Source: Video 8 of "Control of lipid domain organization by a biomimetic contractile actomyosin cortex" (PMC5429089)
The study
The authors build a cell-free minimal actin cortex, with biotinylated actin filaments coupled through neutravidin to biotinylated lipids in phase-separated lipid layers, and test what actin binding and myosin activity do to the lateral organization of lipid domains.

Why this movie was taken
It belongs to the monolayer experiments, in which a lipid monolayer at an air-liquid interface avoids the friction of a solid support. The lipid mix is 3:3:1 DOPC:PSM:Cholesterol with 1 mol% biotinylated lipid. Myosin filaments (myofilaments) and ATP were added; the exact delay before the first frame is not stated. Left panel: ATTO655-DOPE, labelling the liquid extended (disordered, Le) phase; liquid condensed (ordered, Lc) domains appear dark. Middle panel: actin filaments labelled with Alexa-488-phalloidin. Right panel: merge, lipid red and actin green. Myosin is not labelled. Confocal spinning disk images, 20 s apart, 64 time points (most appear twice in the file); the printed clock runs from 0 to 1260 s. Scale bar 10 µm.

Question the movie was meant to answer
In the presence of myofilaments and ATP, what happens over time to the actin layer and to the lipid domains of a monolayer without a solid support?

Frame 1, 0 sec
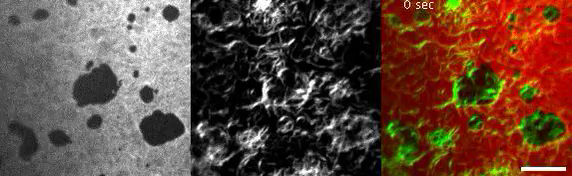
This is a minimal cell cortex built from purified parts: a lipid monolayer at an air-liquid interface with actin filaments tethered beneath it through biotin-neutravidin links. The lipids have separated into a continuous disordered Le phase, reported by ATTO655-DOPE, and ordered Lc domains that exclude the dye. Line tension at the phase boundary favours round domains and their fusion, while attached filaments can pin or deform them. Myofilaments are bipolar assemblies of motors that use ATP to slide and gather filaments. Because tethers transmit that force to lipids and no solid support resists it, the experiment can test whether actomyosin contraction rearranges the domains.

At the start, the actin is a patchy mesh of curved bundles over both phases, with about twice as much signal per area over Lc as over Le, so the tethers probably favour the ordered phase, though not exclusively. In related bilayers the choice of tethering lipid decides which phase follows the actin (PMC3957580). The Lc domains span about 1 to 10 µm and are mostly well separated, although one small domain lies close against the central one. Small ones are nearly round, but the larger ones have lobed, uneven edges lined in places by actin, and a thin Lc thread already leaves the central domain beside its flanking actin. Filaments may hold these boundaries against line tension; incomplete fusion could also explain them. A few dense actin tufts may be early contraction, since myosin was already added, but unlabelled myosin and one frame cannot settle that.

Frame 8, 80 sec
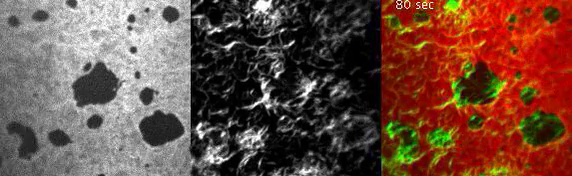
The actin layer is contracting locally, and the central ordered domain is deforming with it. On that domain, bundles that crossed its interior and curved toward its upper edge are drawn, mostly between 20 and 60 s, into a dense tuft at one flank, leaving the upper part nearly bare of actin. This gathering supports the earlier suspicion of myosin-driven contraction, since myofilaments sliding filaments together would produce such a focus; in a related minimal cortex on a bilayer, myofilaments shorten filaments and gather the fragments into foci, while filaments stay intact without them (PMC3545444). Filaments detaching or leaving focus could account for part of the clearing here.

Over the same interval, that domain changes from a lobed outline to an angular one with a peak at its top. Line tension alone would round this shape, so tethered actin is probably pulling on or holding its edge. The large domain below it keeps its outline, and the curved domain is hooked throughout, with focus accounting for most of its apparent change. Small domains hardly move, and no domain clearly fuses or splits, so force seems to act locally, without a sheet-wide collapse.

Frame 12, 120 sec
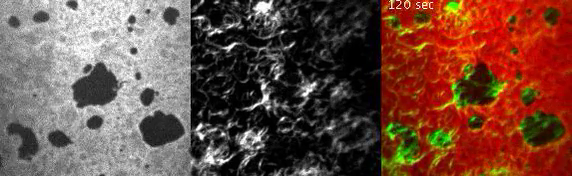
The contraction has slowed to a near standstill on the largest domains, and the central one is being held in its angular shape. The dense actin focus on its flank keeps its star-like arms and position with only slight rearrangement of nearby bundles, and the domain keeps its peak and its corner near that focus. The hooked domain and the large domain below also keep their outlines. One exception is the nearly round domain, about 4 µm across, beyond the row of tiny domains above: a notch opens in its edge at 100 to 120 s.

Persistence on the central domain is informative: line tension should round off fluid domains of this size unless something opposes it, so tethered actin probably still braces the edges, with myosin pull balanced by tethers and line tension. A very viscous ordered phase could also slow relaxation, and the frames cannot separate the two. The small domain beside the central one stays separated by a thin strip of Le phase without fusing, perhaps because the actin around it obstructs contact. The earlier gathering therefore looks like a burst rather than steady contraction so far.

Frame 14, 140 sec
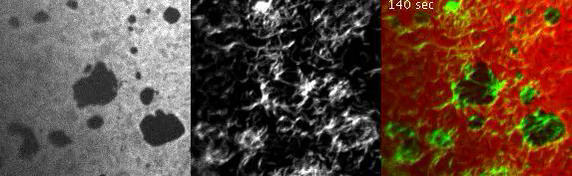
The actomyosin layer stays near its standstill, and no domain moves, fuses or splits. The apparent surge of actin on one side of the field is mostly a tilt in focus, since the lipid image dims and blurs on the opposite side at the same time. It is therefore not new recruitment or contraction.

The sharper view does show how the cortex is arranged on the large domain below the central one. Actin bundles line much of its rim and cross its interior, and its upper edge carries small points and a deepening notch. Line tension should smooth such fine features first, so tethered bundles probably hold or pull them. The notch that opened in the 4 µm domain beyond the tiny ones has closed within this 20 s step, in sharp focus, which suggests that the ordered phase can flow quickly enough to erase a small feature and weakens slow relaxation as the reason the others last. The small domain to the side of the central one also carries a dense actin patch, strengthening the view that actin favours Lc. On the central domain, a thin bundle spans between dense foci on opposite flanks, a possible path for tension across it, though its load cannot be seen.

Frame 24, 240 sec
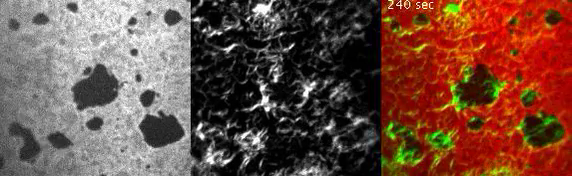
Contraction has not stopped. It has continued locally on the large Lc domain below the central one, so my reading of a single early burst was too simple. Between 140 and 200 s, actin on that domain's upper rim gathers from loose bundles into a few compact foci, while the interior beside them becomes barer. From about 160 s, the broad bump that had sat on this edge since the start is narrowed into a small finger, as Le phase cuts a deeper notch beside it while its tip hardly advances. The finger remains at 240 s. Sharpening of a feature that line tension should erase favours active pulling by tethered actin over slow relaxation alone, with myosin the likely motor.

The thin bundle across the central domain is gone by 160 s, having probably broken, detached or been reeled into a focus. The domain's peak and flanks persist, so that bundle was not essential for holding its shape.

The late actin dimming around the large domain follows a focus shift, so it does not show filament loss. No domains fuse or split.

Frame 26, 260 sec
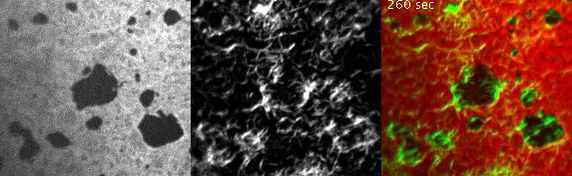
The cortex is mostly holding its shape, with at most a small further gathering of actin on the large Lc domain below the central one. There, the long thin bundle that ran just inside the upper rim now looks shorter and interrupted, with a compact actin spot beside it, and the focus at the upper corner is tighter. This would fit myofilaments continuing to reel bundles into foci, but one 20 s step cannot separate that from a bundle moving into or out of focus. Much of the apparent actin gain on this side is focal, because the hooked domain on the opposite side blurs at the same time.

The ordered domain's finger, notch and corners persist, and the central domain keeps its peak and flanking actin foci. Tethered actin therefore probably still resists line tension at these edges. Neighbouring domains remain separate, with no visible fusion or splitting, so any remaining contraction is still local.

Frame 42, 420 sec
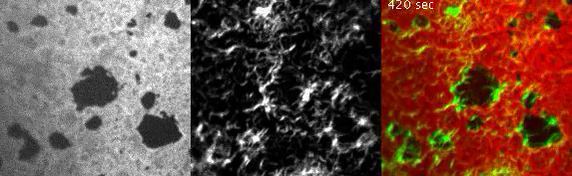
The actomyosin layer keeps contracting locally, clearing actin from the interior of the large Lc domain below the central one and concentrating it at the rim. A continuous bundle spans this domain at 280 to 300 s, so the interruption I noted at 260 s was not lasting shortening. By 340 s the span is gone, leaving compact foci at its former ends. By 420 s the interior is nearly bare, with actin density there about a quarter of the rim's, down from about 0.6 at 300 s. Myosin pull followed by rupture or detachment would explain this loss, though no recoil is resolved.

The ordered phase responds at several edges. The large domain's side near one focus is drawn to a sharper point, small spikes appear on its shoulder, and its gap to the small domain above narrows to roughly 1 µm, half its starting width. A tiny domain beside the central one is drawn into a streak around 300 s. The 4 µm domain beyond the tiny ones, with a compact actin focus on its rim, starts to elongate after 320 s without changing area, so it is deformed and not growing. The central domain's peak becomes blunter, and a Le-like spot appears inside its upper flank, perhaps because tethered actin is indenting the boundary; the similar spot beside the flanking focus has been there since the start. The small domain beside its peak now seems to touch it, but fusion is unclear.

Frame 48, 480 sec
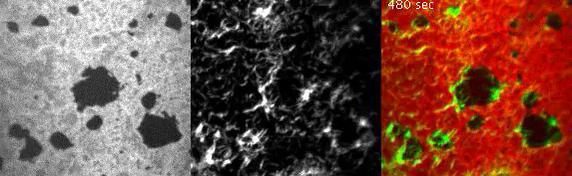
The cortex is close to mechanical balance over this minute, with little new contraction. The central Lc domain keeps its dense flanking actin foci, and the large domain below keeps its finger, corners and nearly bare interior. The drop in actin around that lower domain, along with sharper actin and lipid detail on the opposite side, is mostly a shift in focal tilt, not filament loss or recruitment.

The small domain against the central domain's peak stays in contact, with a wedge of Le phase still cutting between them. Freely merging fluid domains should fill such a cleft to shorten their boundary, so its persistence suggests stalled coalescence, perhaps braced by tethered actin, or contact without a real merger. The Le-like spots at the edge beside the actin focus also remain, so they are not noise. The hooked domain now shows a narrower waist between its two lobes, possibly from actin pulling, but sharper focus could produce this too.

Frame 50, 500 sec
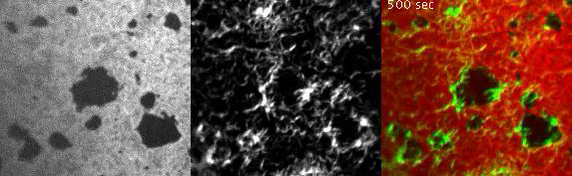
The cortex stays close to mechanical balance over this 20 s step, with one possible change: the small Lc domain at the central domain's peak may be merging further. The narrow wedge of Le phase that cut between them is now a shallower notch, as expected if line tension is slowly closing the cleft. Focus has tilted again, though, softening domains on that side, and blur alone could hide so thin a slit. If the notch stays shallow when focus returns, the coalescence I called stalled was only slow.

The stronger actin foci on the large domain below, on the small domain above it and on the central domain's nearer flank come mainly from this tilt, not from new recruitment. The foci reappear where they were before, which confirms that the earlier dimming was not filament loss. The large domain keeps its finger, corners and sparse interior, so tethered actin probably still braces its edge.

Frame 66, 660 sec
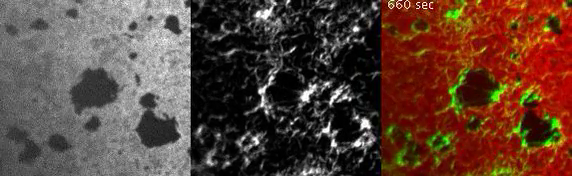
The ordered phase is still being remodelled, now mainly where the small Lc domain faces the large domain below it. From about 520 s the corner of the large domain nearest the small one swells into a rounded peak, which advances about 1 µm by 600 s. The small domain does not reach out to meet it: its near edge draws back by about 0.5 µm, and by 580 to 600 s the domain is flattened and notched. The gap, which had been narrowing since the start, is then too thin to resolve, but fusion is not certain. Actin on the small domain meanwhile tightens into aligned bundles on its far part, leaving its near side and the large domain's peak barer. Myosin-driven gathering probably distorts both domains through their tethers, and clearing actin from the gap may let the edges approach; what pushes the actin-poor peak forward is not visible.

The central domain's top is now a broad, uneven crown with no deep cleft. That favours slow merging of the small domain there over the permanently stalled coalescence I suggested. Its flanking actin focus stays put while its interior clears further, to about a tenth of the rim's actin density, leaving a few faint strands across it. The domain beyond the tiny ones also keeps stretching, from about 1.3 to 1.5 times as long as wide, so contraction acts locally but at several sites.

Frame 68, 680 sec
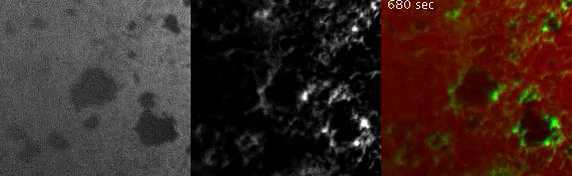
The cortex shows no clear remodelling over this 20 s step. Actin and lipid signals fall together, most strongly on the side away from the large Lc domain, so the layer has moved out of focus rather than losing filaments or mixing its phases. The central domain's flanking actin focus and the compact foci around the large domain's rim stay in place, which fits a network still anchored to the ordered phase and under roughly balanced forces.

The large domain keeps its angular outline and a trace of its finger, so its edge has not relaxed toward a circle. The small domain above still carries its aligned bundles, and the large domain's peak still reaches up to it. The strip of Le phase between them is now hard to see, but blur alone could hide so thin a gap, so fusion remains undecided. The central domain's smoother crown and the loss of faint strands across its interior are equally unreliable here.

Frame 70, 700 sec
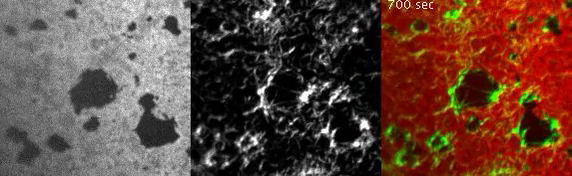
The ordered phases of the small Lc domain and the large domain below it now appear to have joined. With focus restored, a narrow dark neck links the small domain's lower lobe to the large domain's peak, where a strip of Le phase lay before. The join probably formed during or just before the blurred interval, although a gap below resolution cannot be excluded. Actin remains bundled on the small domain's upper part and around the large domain's rim, leaving the neck nearly bare, so contraction may have cleared filaments that kept the edges apart. Line tension should now widen the neck, but rim-bound actin may slow this.

On the central domain, thin actin strands again span the interior between the flanking foci, so their absence at 680 s was only blur. Its uneven, uncleft crown also persists, supporting slow merging there. The broad rise in actin and lipid signal is refocusing, not recruitment.

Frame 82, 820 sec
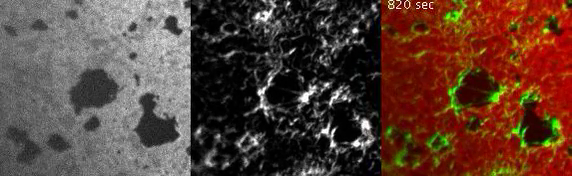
The join between the small Lc domain and the large one below it is a real fusion, and line tension is now reshaping the merged domain. The neck widens from about 1.6 µm at 700 s to 1.9 µm at 740 s and 2.2 µm by 820 s, which a gap hidden by blur would not do, and the merged area equals the sum of the two domains. The actin-poor junction fills in, while the actin-lined upper end and large domain's rim keep their positions, and the finger and corners survive. Local relaxation therefore proceeds where few filaments are visible, probably because tethered actin braces the edges elsewhere. The merged domain remains far from round after two minutes, although viscous lipid flow could also slow it.

The central domain barely changes: its uneven crown, side focus and lower tail persist. Thin, nearly straight actin strands still span its interior between opposite flanks, consistent with tension, but they do not visibly draw the edges together. The domain beyond the tiny ones finishes stretching, at about 1.6 times as long as wide, with its actin focus still on one edge and its new lobe nearly bare. Contraction now looks weak, with coalescence the main ongoing change.

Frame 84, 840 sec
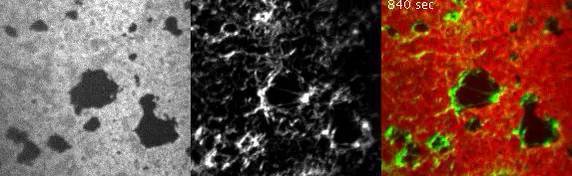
The cortex shows no clear remodelling over this 20 s step, so any remaining change is slow. Actin dims around the merged Lc domain while actin and lipid detail sharpen around the hooked domain on the opposite side, which is another focal tilt, not filament loss or recruitment. The compact foci and aligned bundles around the merged domain stay in place as they dim, so the network remains anchored there.

The merged domain keeps its broad column, side finger and corners. Its neck is about 2.2 µm wide, and one step is too short to show whether it still widens. Growth had already slowed after the first 40 s of the join, perhaps because the sharply curved neck filled in first and actin-lined edges resist further rounding; slow lipid flow is an alternative. Thin, straight strands still span the central domain between its flanking foci without drawing its edges closer. In sharper focus, the hooked domain's lobes are joined only by a narrow waist, supporting a real constriction, but neither its cause nor any progress towards splitting is resolved.

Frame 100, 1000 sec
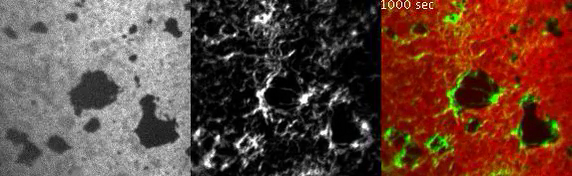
The cortex is now changing slowly: over 160 s no Lc domain visibly fuses, splits or travels, and the actin foci keep their anchor points. Line tension still acts on the merged domain, whose neck widens from about 2.2 to 2.6 µm, while its side finger and corners survive. The central domain retains its uneven crown, flanking foci and lower tail. Relaxation at the actin-poor neck beside persistence at actin-lined edges suggests that rim-bound actin braces those edges, although slow flow in the ordered phase sets the pace at the neck.

The most informative change is in the strands across the central domain. Until about 900 s the upper one runs straight between opposite flanks, as a loaded strand would. From about 920 to 960 s its end separates from the far rim and the strand becomes wavy, then its free end starts to retreat toward the dense flanking focus by 1000 s. Rupture or detachment at that rim would release tension and let myosin reel the strand in, though an end dipping out of focus could mimic part of this. The domain outline does not respond, so the strand carried little of the load that holds its shape. The hooked domain's waist shows no clear progress toward splitting.

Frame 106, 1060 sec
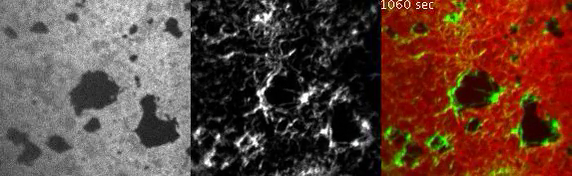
The cortex stays nearly still over this minute: no Lc domain visibly fuses, splits or moves, and the actin foci keep their anchor points. The merged domain retains its broad column, side finger and corners about six minutes after the join appeared, with its neck widening by no more than about 0.1 µm, and the central domain keeps its uneven crown and lower tail. Rim-bound actin may nearly balance line tension, or the ordered phase may flow slowly; this interval cannot separate them.

The upper strand inside the central domain keeps shortening. It remains rooted in the flanking focus while its free end draws back by another 0.5 µm or so, continuing the retreat that followed its release from the opposite rim. A filament simply fluctuating through focus should lengthen as often as it shortens, so steady retreat suits a thin bundle being reeled in and compacted by myofilaments; stepwise breakage would also shorten it. If myosin is the cause, some motors still have ATP, and the stillness of the domains reflects a braced or poorly connected network more than a dead motor.

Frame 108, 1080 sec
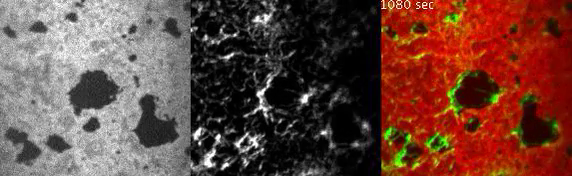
The cortex shows no resolvable remodelling over this 20 s step. The merged Lc domain keeps its column and side finger, and the central domain keeps its crown, tail and flanking actin foci, so any net force on the ordered phase acts too slowly to see here. Actin dims around the merged domain while actin and lipid detail sharpen on the hooked domain's side, which is another focal tilt and not filament loss, recruitment or a change in Le composition. The central domain's slightly more knob-like tail is no larger than this shift could produce.

The sharper side does show a fine, connected actin mesh still spread over the Le phase between the domains, with the densest actin around the hooked domain and its neighbour. Contraction has therefore condensed actin locally without sweeping the whole layer into foci. Sparse links between foci, tethers to the lipids or dwindling ATP could each explain why it stopped short, though the strand that has been shortening on the central domain argues against a complete loss of motor activity.

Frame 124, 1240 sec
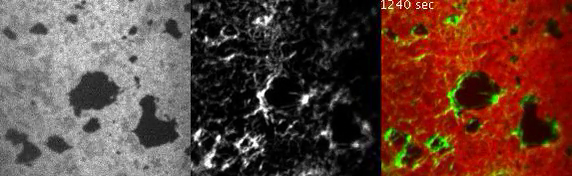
The cortex is close to arrest through these 160 s, with force balance or slow flow holding the pattern that earlier contraction and fusion produced. No Lc domain visibly fuses, splits or travels. The merged domain keeps its broad column, side finger and corners nine minutes after joining; its neck has nearly stopped widening, at about 2.8 µm. The central domain retains its uneven crown, lower tail and flanking actin foci.

Even the tiny Lc domain beside the central one stays put and keeps its drawn-out shape, almost three times as long as wide. A free domain that small should wander and round up, so the surrounding actin mesh or its own tethers probably hold it, although a viscous monolayer could also slow it.

The upper strand inside the central domain is the clearest moving part. Its free end draws back toward the flanking focus until about 1160 s, and the remaining stub, about 2 µm long, is brighter than the long strand was. Shortening with brightening fits compaction by myofilaments, as seen on single filaments in a related minimal cortex (PMC3545444), though sharper focus could add to the brightness. The domain edge does not follow it. Faint, shifting mottling in the Le phase is too weak to show new domains. A jammed or weakly connected network explains the near arrest better than fully spent ATP.

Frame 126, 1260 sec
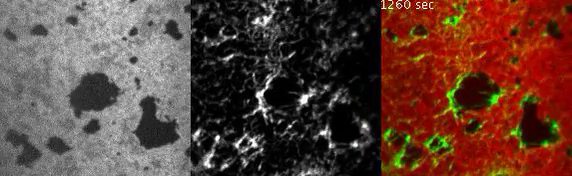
The cortex ends the recording almost at rest, with no Lc domain fusing, splitting or changing shape over this last 20 s. The central domain keeps its tail, flanking actin foci and the shortened stub of its upper strand, and the merged domain keeps its column, finger and corners. Actin sharpens slightly around the merged domain while the lipid signal dims on the opposite side, which is another small focal tilt. The mottling in the Le phase changes without forming domains.

The final pattern qualifies my early view that actin simply favours Lc: the two largest ordered domains are now nearly bare inside, with less than a tenth of the actin density on their rims, while a sparse mesh remains over Le. Contraction probably dragged filaments to the phase boundary, where tethers deformed the edges and perhaps helped two domains meet. The layer therefore contracted locally, then slowed almost to a halt, leaving irregular domains that line tension has not rounded. Without myosin labelling or a myosin-free comparison here, the motor's role remains inferred.

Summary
In this minimal cortex, filaments tethered to a lipid monolayer can transmit contractile force to ordered Lc domains, while line tension tends to round and fuse them. At 0 s, a patchy actin mesh covers both phases, about twice as dense over Lc as over Le. Within 60 s, actin on the central domain gathers toward one flank and the domain becomes angular. Between 140 and 420 s, bundles on the large lower domain condense into rim foci, its interior clears, and a bump on its edge is sharpened into a finger. A tiny domain is drawn into a streak around 300 s, and a nearly round 4 µm domain stretches at constant area to 1.6 times as long as wide by 800 s. The small domain at the central domain's peak slowly merges with it, leaving an uneven crown by 660 s. The gap between another small domain and the large one narrows from about 2 µm at 0 s, and from 520 to 600 s the large domain swells a peak toward it. They appear joined at 700 s, and the neck widens from 1.6 µm to 2.2 µm at 820 s and 2.8 µm by 1240 s. After 840 s change is slow: foci stay anchored, the merged domain stays far from round, and a sparse mesh persists over Le, but one strand on the central domain comes free at about 940 s and shortens until about 1160 s.

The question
The movie answers partly. With myofilaments and ATP present, actin condenses locally into foci and rims around Lc domains instead of collapsing as one sheet. The ordered domains deform with it; one fusion is clear and a second likely, and no splitting is resolved. Frames 0 to 80 s and 140 to 420 s show gathering and edge deformation, 320 to 800 s shows stretching of a domain, 500 to 820 s shows approach and fusion, and 840 to 1260 s shows near arrest. Actin and lipid changes are therefore coupled in place and time. The cause is less certain: myosin is unlabelled, there is no myosin-free or ATP-free comparison here, contraction may have begun before recording, and focal tilt makes actin intensity unreliable. In a related bilayer cortex, myofilaments shorten filaments and gather them into foci, while filaments without them stay intact (PMC3545444), which supports the motor as the source of the gathering.

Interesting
1. Actin moves from over the ordered domains to their boundaries: in the two largest, interior density falls from about 0.4 and 0.7 of the rim's to less than 0.1. Tethers may slide within Lc and catch at the phase edge, or filaments may detach. I am confident of the pattern, not the mechanism. Labelling neutravidin and myosin would separate these.

2. The large domain's fusion occurs at an actin-poor gap, and the neck widens fast, then ever more slowly, while actin-lined edges do not round. A small notch in another domain closed within 20 s at 140 s, so the ordered phase can flow. Actin may both block fusion and brace shape; I am moderately sure, from one clear event. Severing actin after fusion should release rounding if actin braces the edge, but not if viscous flow limits it.

3. Domain motion nearly stops with a connected mesh still over Le, yet the released strand keeps shortening. Motors therefore probably still work late, and a jammed network or too few connections explains the near arrest better than fully spent ATP. In the supported bilayer of the same main lipids (Video 5), actin has condensed into isolated foci by 415 s, although actin density may differ. Adding ATP late, or varying crosslinker and tether density, would test this.

